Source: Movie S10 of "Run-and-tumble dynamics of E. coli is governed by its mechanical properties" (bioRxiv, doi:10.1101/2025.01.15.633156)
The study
The authors build a detailed computer model of an E. coli cell with several helical flagella in fluid, and ask how body shape, flagellar properties and the placement of flagella on the body affect run-and-tumble swimming. They compare the simulations with films of real bacteria. In the paper's terms, a run is when all flagella are in one tight bundle, and a tumble is when one or more flagella leave it.

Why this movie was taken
It is an experimental recording for comparison with a simulated cell of a given flagella arrangement. One free-swimming bacterium is filmed, most likely strain AD62 (wild-type-like motility; the strain is not stated for this file). Green is GFP in the cell body; red is Alexa 647 dye on the flagella; overlap looks yellow. Single panel, widefield epifluorescence, 63x objective, with a motorised stage following the cell in 3D, so position in the frame is not true displacement. 80 frames per second (0.0125 s apart); printed clock 0 to 0.275 s. No scale bar.

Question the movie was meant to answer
How are the flagella arranged relative to the body, and how do flagella and body orientation behave over time?

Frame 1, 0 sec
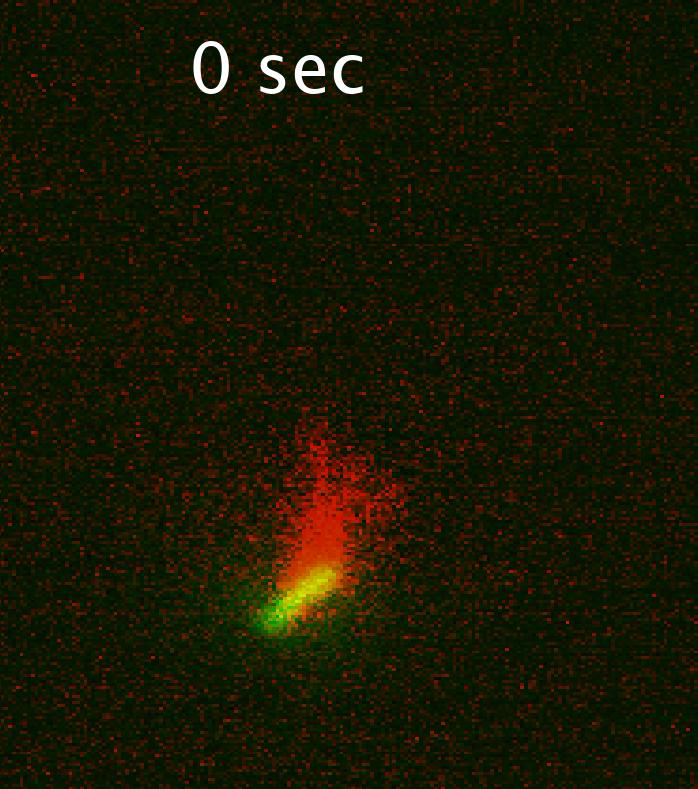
This *E. coli* cell swims with several helical flagella, each a stiff protein filament joined by a flexible hook to a rotary motor in the cell envelope, driven by ions (protons in *E. coli*) flowing inward. From other work, when all motors turn counterclockwise the left-handed filaments wrap into one bundle that pushes the cell, while the body counter-rotates to balance torque. When the chemotaxis protein CheY-P switches one or more motors to clockwise, those filaments can leave the bundle and the cell tumbles and reorients. The movie probes how the places where flagella attach shape this bundling and the body's orientation.

Here the flagella are gathered on one side and toward one end of the body: Alexa 647 overlaps the GFP along much of the rod but fades at the far pole, which is probably the leading end if the cell is swimming. The filaments leave at a marked angle to the body's long axis rather than trailing straight behind it. They form a dense base that thins into a main strand and a fainter side branch, suggesting a loose bundle or one with a filament splayed out, as in a tumble. Blur from fast rotation and defocus could also broaden it, so a single frame cannot settle run or tumble, or motor direction.

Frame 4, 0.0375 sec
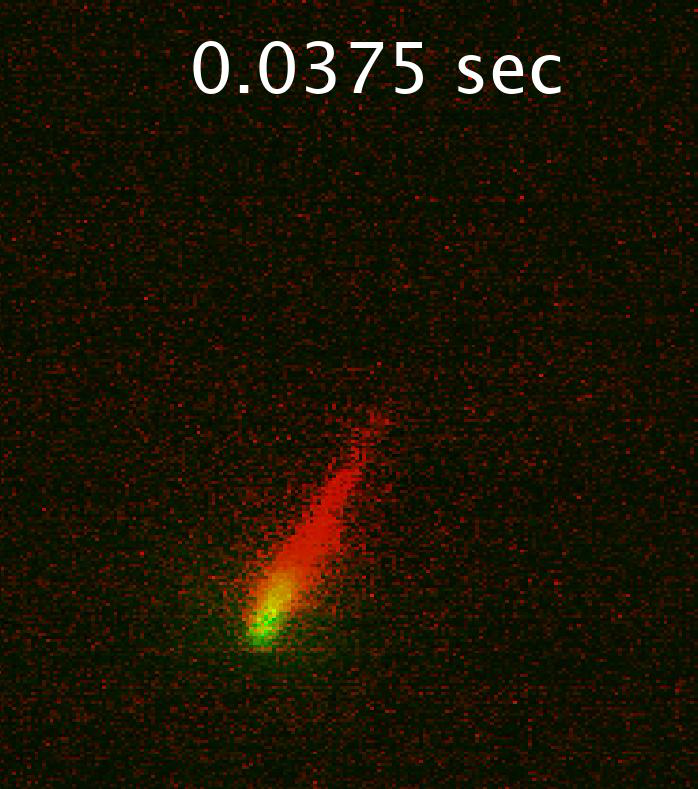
The cell's body is wobbling about its flagellar bundle while the filaments gather into one strand. In the first 0.025 s the rod swings by roughly 50°, crossing from one side of the bundle to the other, then swings back into line with it. The flagella change direction less, and their base shifts from one flank of the body to the other. This fits a body that counter-rotates against an off-axis bundle, tracing a cone seen here in projection; in other work *E. coli* bodies roll at roughly 10–25 turns per second, fast enough for this swing. The shorter-looking rod now probably tilts out of the focal plane.

The splayed side branch disappears and the flagella form a single tapered strand behind the body, so the cell is probably tightening its bundle into a run, perhaps as a tumble ends. A stray filament out of focus remains possible. The steep angle noted at 0 s now looks like a passing phase of motion rather than a fixed offset.

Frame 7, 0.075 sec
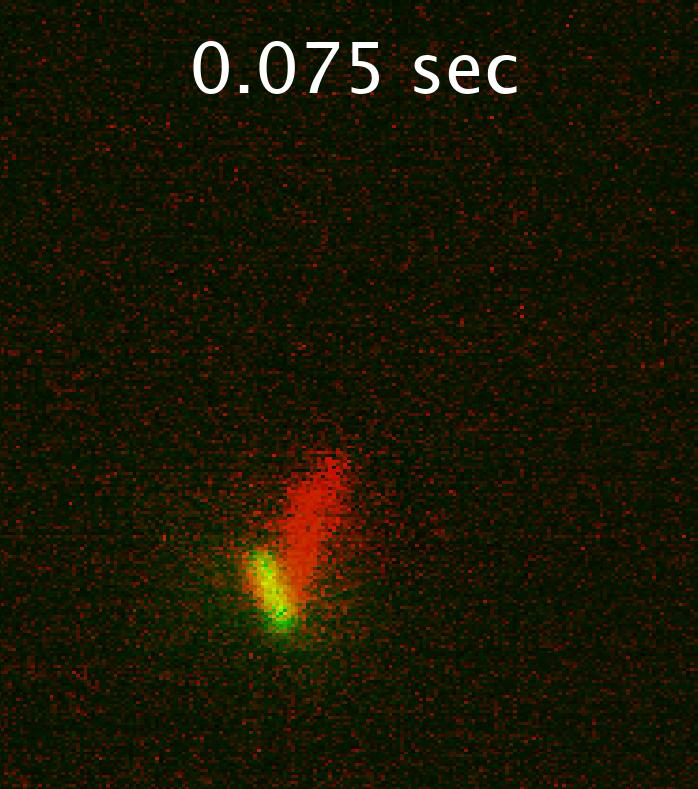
The body is swinging away from its flagella again, so their alignment at 0.0375 s was a brief phase. The rod stays nearly in line with the filaments until 0.05 s, then turns by about 55° in 0.025 s, while the flagella hardly change direction. A wide angle recurs, but on the opposite side of the flagella from 0 s, so this is not the same phase of a wobble. The first swing out and back took about 0.05 s, or roughly 20 turns per second if it was one cycle of body roll; this one has already carried the rod farther, about 45° from the flagella against about 30° before.

With the rod turned aside, the filaments run along one flank almost to the dye-poor pole, so some probably attach on the side or near that end and bend back through their hooks.

The flagella also become shorter-looking and broader, and a side lobe appears briefly at 0.0625 s. This weakens my reading of a bundle tightening into a run: it may be loosening, perhaps as a tumble begins. A bundle tilting out of focus, or its helical turns seen in projection, could look the same, so motor switching remains unproven.

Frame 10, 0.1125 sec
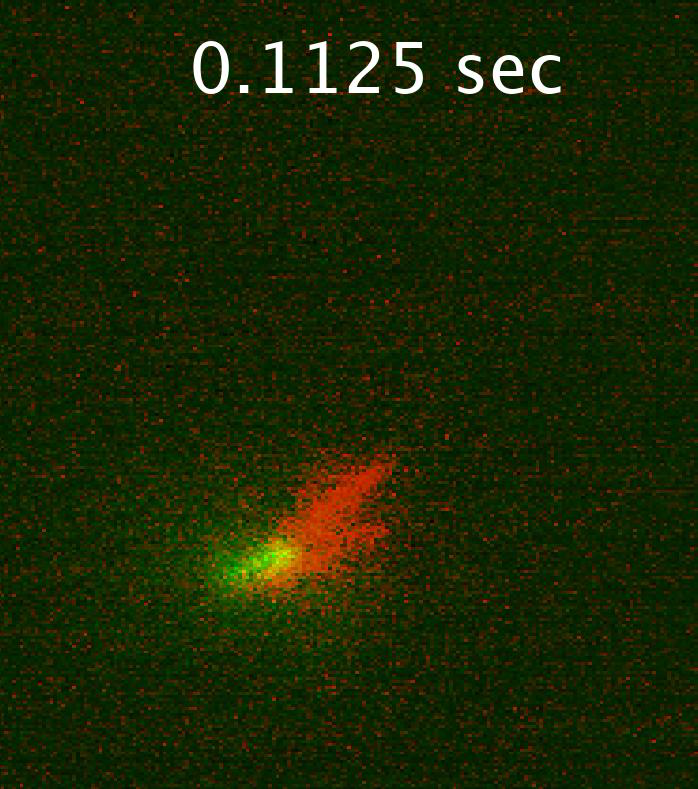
The body swings across the base of its flagella, from lying at a sharp angle beside them to nearly in line ahead, like an opening hinge. The rod turns in one direction throughout, by about 90° and fastest at the end, while the flagella turn roughly 25–30° the opposite way. It passes perpendicular to the flagella by about 0.1 s. Since 0.05 s the body has turned about 145° without reversing, so this alignment is not a return of the earlier one: the opposite pole now faces the flagella. So large a one-way turn exceeds the wobble seen earlier and is more probably a real reorientation, such as the start of a tumble, although a wide cone seen obliquely could contribute. The fading, blurred far pole suggests the rod is tilting out of focus.

Followed through the turn, the pole that looked dye-poor at 0.075 s becomes the dye-overlapped one at the flagellar base, so my use of dye overlap to guess a fixed leading pole was unsafe.

Dye also appears on the opposite flank, so a filament probably attaches there or crosses the body. The flagella broaden by 0.1 s and end as two unequal prongs, favouring a loose bundle or splayed filament, as in a tumble, although helical projection remains possible.

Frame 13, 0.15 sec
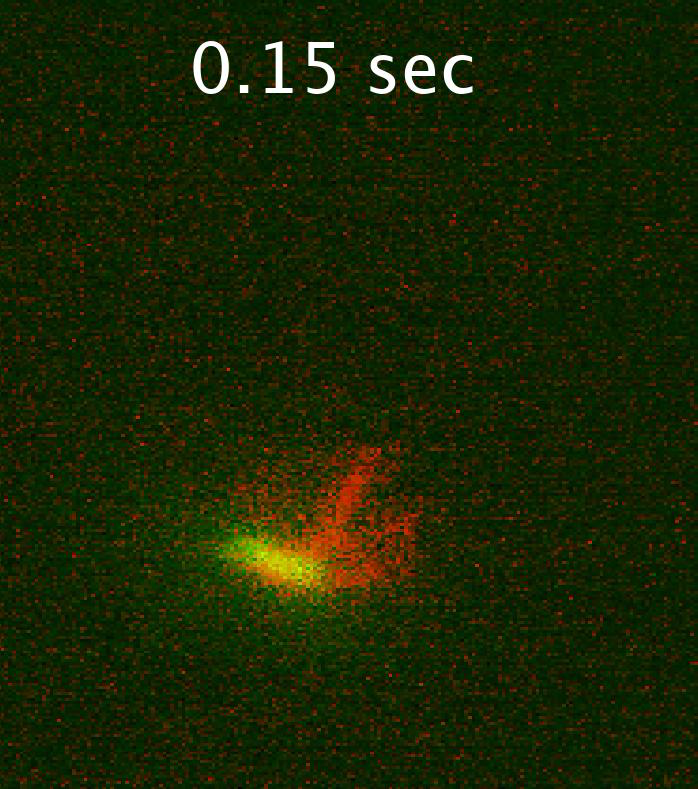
The cell's flagella are now spread into at least two groups, while the body swings out of line with the main one again. By 0.125 s the two prongs have become roughly parallel strands with a dim gap, one trailing from the pole and one beside the flank. The second then spreads into a diffuse fan. This lasting separation strengthens the loose-bundle reading, and a tumble in the paper's sense is now more likely, probably with some motors turning clockwise, though motor direction is not visible. The blurred envelope of one spinning helix could also show two edges, but would explain the uneven fan less well.

The rod stays near alignment until 0.125 s, then reverses its turn and swings back about 45° in 0.025 s as the main strand turns roughly 30° the opposite way, leaving them nearly perpendicular. The body is retracing the sweep it has just made, back over the same side of the flagella. The swing out and the return begun here are slower and wider than the first wobble, so regular roll alone explains them poorly; a separated filament pulling on the body is a probable added cause.

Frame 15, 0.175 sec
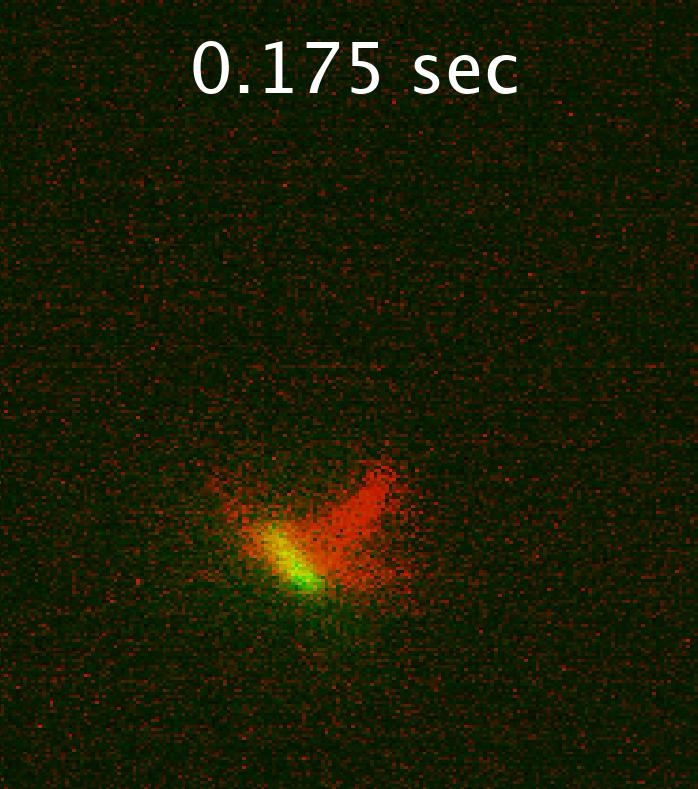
The cell now has flagella spread in at least three directions, which strengthens the tumble reading. A faint strand emerges by 0.1625 s and sharpens by 0.175 s, pointing outward from the pole opposite the fan, nearly in line with the body. The main strand leaves the flank almost perpendicular to the rod, and the fan persists near the other pole. One spinning bundle would hardly produce a strand at the opposite pole, so one or more filaments have probably separated. The separated filaments' motors may be turning clockwise, but their rotation is not resolved.

The body turns about 30° and the main strand about 15° in the same sense, so they stay nearly perpendicular instead of counter-turning as before. The body's turn also slows, from about 20° in the first frame interval to about 10° in the second. The cell is probably reorienting partly as a unit, though roll seen in projection could contribute.

Dye overlap shifts from the fan-side pole toward the other, consistent with filaments moving across the body. The new strand need not attach at the pole it extends past: a filament rooted elsewhere could lie along the body and project beyond it, so attachment sites remain unresolved.

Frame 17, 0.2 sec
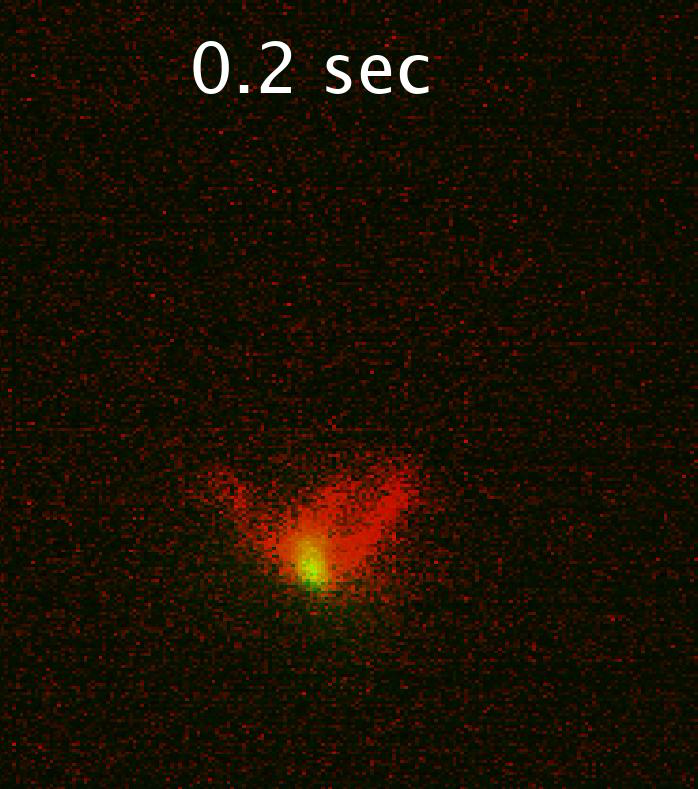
The cell remains in what is probably a tumble: its flagella are still in at least three groups, and the main strand itself is opening. By 0.2 s it has split into two roughly parallel strands with a dim gap, one leaving the flank and one leaving near the dye-overlapped pole. Filaments in the main strand are probably separating, though one rotating helix could show two edges. The fan near the other pole fades, perhaps gathered into the flank strand or out of focus.

The body tips steeply out of the focal plane: its visible length falls by about 40% in 0.025 s, with one end blurring. Over the same time its projected axis turns about 25°, mostly after 0.1875 s, narrowing its angle to the main strand from nearly 90° to about 55–65°. The lone strand barely changes direction as the rod turns out of line with it, so the filament probably pivots at a flexible hook rather than turning rigidly with the body, though some of the apparent turn may come from tilt.

The tumble is therefore turning the body in three dimensions, and its in-plane angle alone now understates the motion.

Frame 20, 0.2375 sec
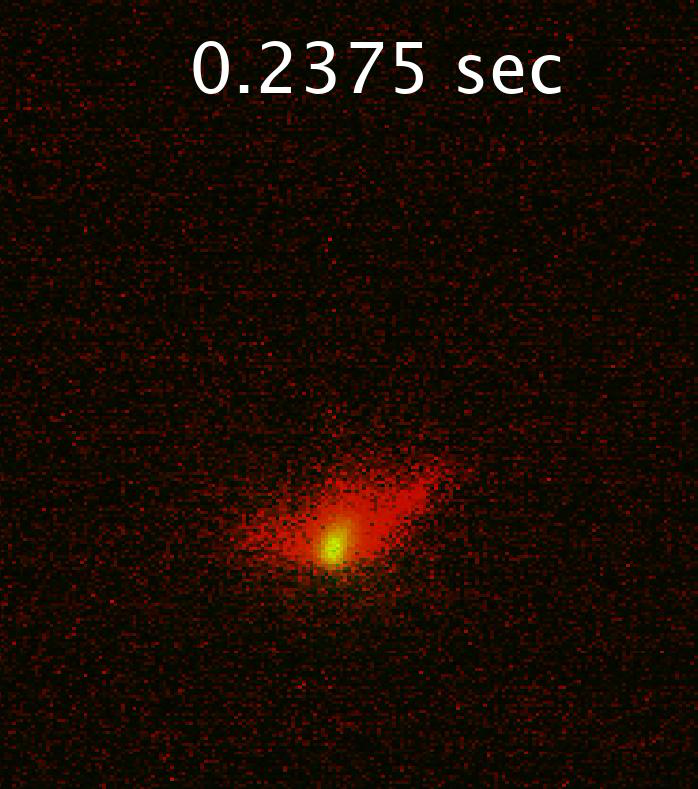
The cell is probably still tumbling, although part of its flagellar bundle may be regrouping. The two strands that had opened apart at 0.2 s close over the next 0.025 s and form one broad, tapered wedge by 0.2375 s. Flow coupling between filaments turning the same way could draw them together, but a rolling body could also bring separate filaments into overlap, and the hazy edges suggest some lie out of focus.

The lone strand stays outside this group, so the cell does not meet the paper's definition of a run. It swings about 30° away from the main group and becomes shorter-looking and more diffuse, while the main group turns only about 10°.

The body has tipped until it points largely along the line of sight, its outline reduced to little more than a short oval. Its projected axis holds nearly still until 0.225 s, then turns about 33° toward the main group in a single frame interval, leaving an angle of about 37°. For so steep a rod, a small change of tilt can swing the projected axis widely, so this does not show that the cell is realigning with its bundle. The lone strand's change of direction is more secure, and fits a filament that pivots at its hook.

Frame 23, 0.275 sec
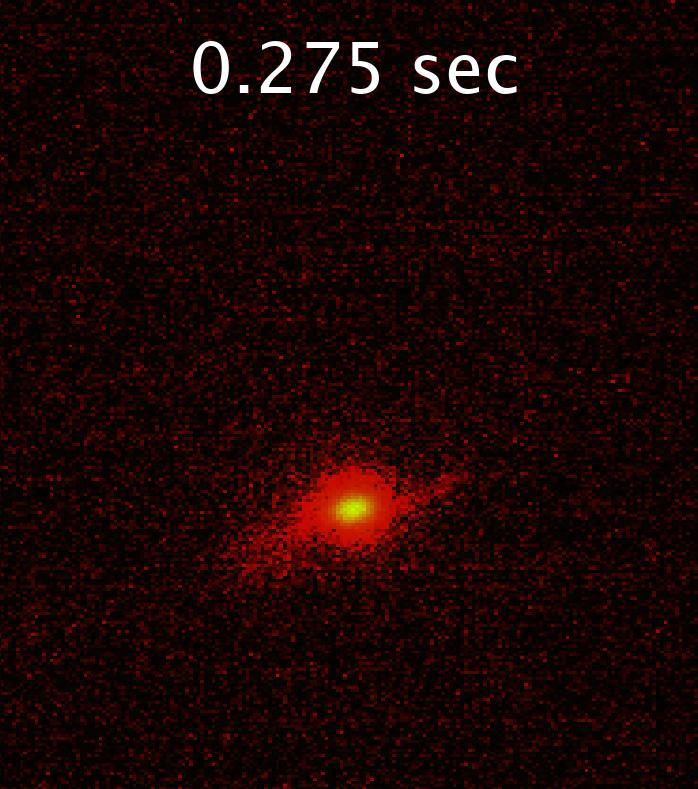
The cell is still probably tumbling when the recording ends, with flagella extending from both sides of its body. By 0.25 s the broad wedge has narrowed to a thin strand, and Alexa 647 signal then gathers into a compact, rounded halo around the body. The GFP body shows no matching halo, so the halo is flagella rather than a blurred image of the body. Some filaments have probably tilted along the line of sight together with the body, or folded around the cell, so my suggestion that the bundle was regrouping now looks doubtful.

The body ends nearly end-on, its visible length about one third of that at 0.15 s. Its projected axis turns about 60°, fastest between 0.25 and 0.2625 s, and ends roughly in line with the thin strand, which turns only about 15–20°. With so short an outline, neither that turn nor the final alignment measures the body's true reorientation. The lone strand swings about 30° the opposite way, ending almost opposite the thin strand.

The opposed strands show that some filaments lie outside the bundle, not where they attach. In the study's simulated tumble with flagella attached near one end, a reversed filament also loops out on the far side of the body. Attachment sites and motor directions remain unresolved.

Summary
An *E. coli* cell swims by rotating several helical flagella through hooks and ion-driven motors. In other work, counterclockwise rotation bundles the filaments while the body counter-rotates, and clockwise rotation can free filaments and reorient the cell. Here the flagella start mostly on one side, with a faint side branch at 0 s and a single tapered strand by 0.0375 s. The body first swings about 50° across them and back within 0.05 s, which fits body roll against an off-axis bundle. It then turns about 150° one way between 0.05 and 0.125 s, so the opposite pole comes to face the flagella, and swings back afterwards. From about 0.1 s the flagella separate: two strands by 0.125 s, a strand plus a fan at 0.15 s, and three directions by 0.175 s. The body then tips steeply out of the focal plane. The main group closes into a wedge by 0.2375 s, but a lone strand stays outside, and at 0.275 s strands extend from opposite sides of a nearly end-on body. The cell probably moves from a bundle into a tumble and does not visibly return to a run.

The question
The movie answers this partly. During the probable tumble the flagella do not act as one bundle. They leave the flank and one pole at 0.15 s, extend to both sides at 0.2 s, and lie nearly opposite at 0.275 s. This does not show that they attach all over the body: in the study's simulated cell with flagella near one end, a reversed filament also loops past the far side during a tumble. The early flagella, gathered on one side, are compatible with such an arrangement, but the number of filaments and their attachment sites are unresolved. The body's angle to the main group changes from nearly aligned (0.0375 and 0.1125 s, with opposite poles facing the flagella) to nearly perpendicular (0.15 to 0.175 s), with turns of up to about 70° in 0.025 s. The flagella usually turn less. After about 0.19 s the body is so tilted that its projected angle is a poor guide, and stage tracking hides the swimming path.

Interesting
1. The lone strand holds its direction at 0.2 s as the body turns, then swings away from the main group until 0.275 s. A flexible hook may uncouple a freed filament from body rotation. My confidence is low to moderate, because the body is nearly end-on for much of this time. Stiffened-hook mutants filmed in several planes would test it.

2. The body's long one-way turn begins after 0.05 s, before separate strands are clear at about 0.1125 s. It far exceeds the usual run wobble in the study's other films, and one of those also shows the body swinging aside just before its flagella splay. A reversed motor may therefore twist the body while its filament is still caught in the bundle. My confidence is low, with one event here; faster filming with a single filament labelled differently, compared with a smooth-swimming *cheY* mutant, would test it.

3. Flagellar dye forms a rounded halo around the compact body at 0.275 s. The simplest explanation is an end-on view of the body and the filaments near it. Filaments may instead fold around the cell or change to the semi-coiled or curly forms that mark clockwise rotation (PMC3917375). My confidence is low; faster multi-plane imaging at fixed contrast would distinguish these.

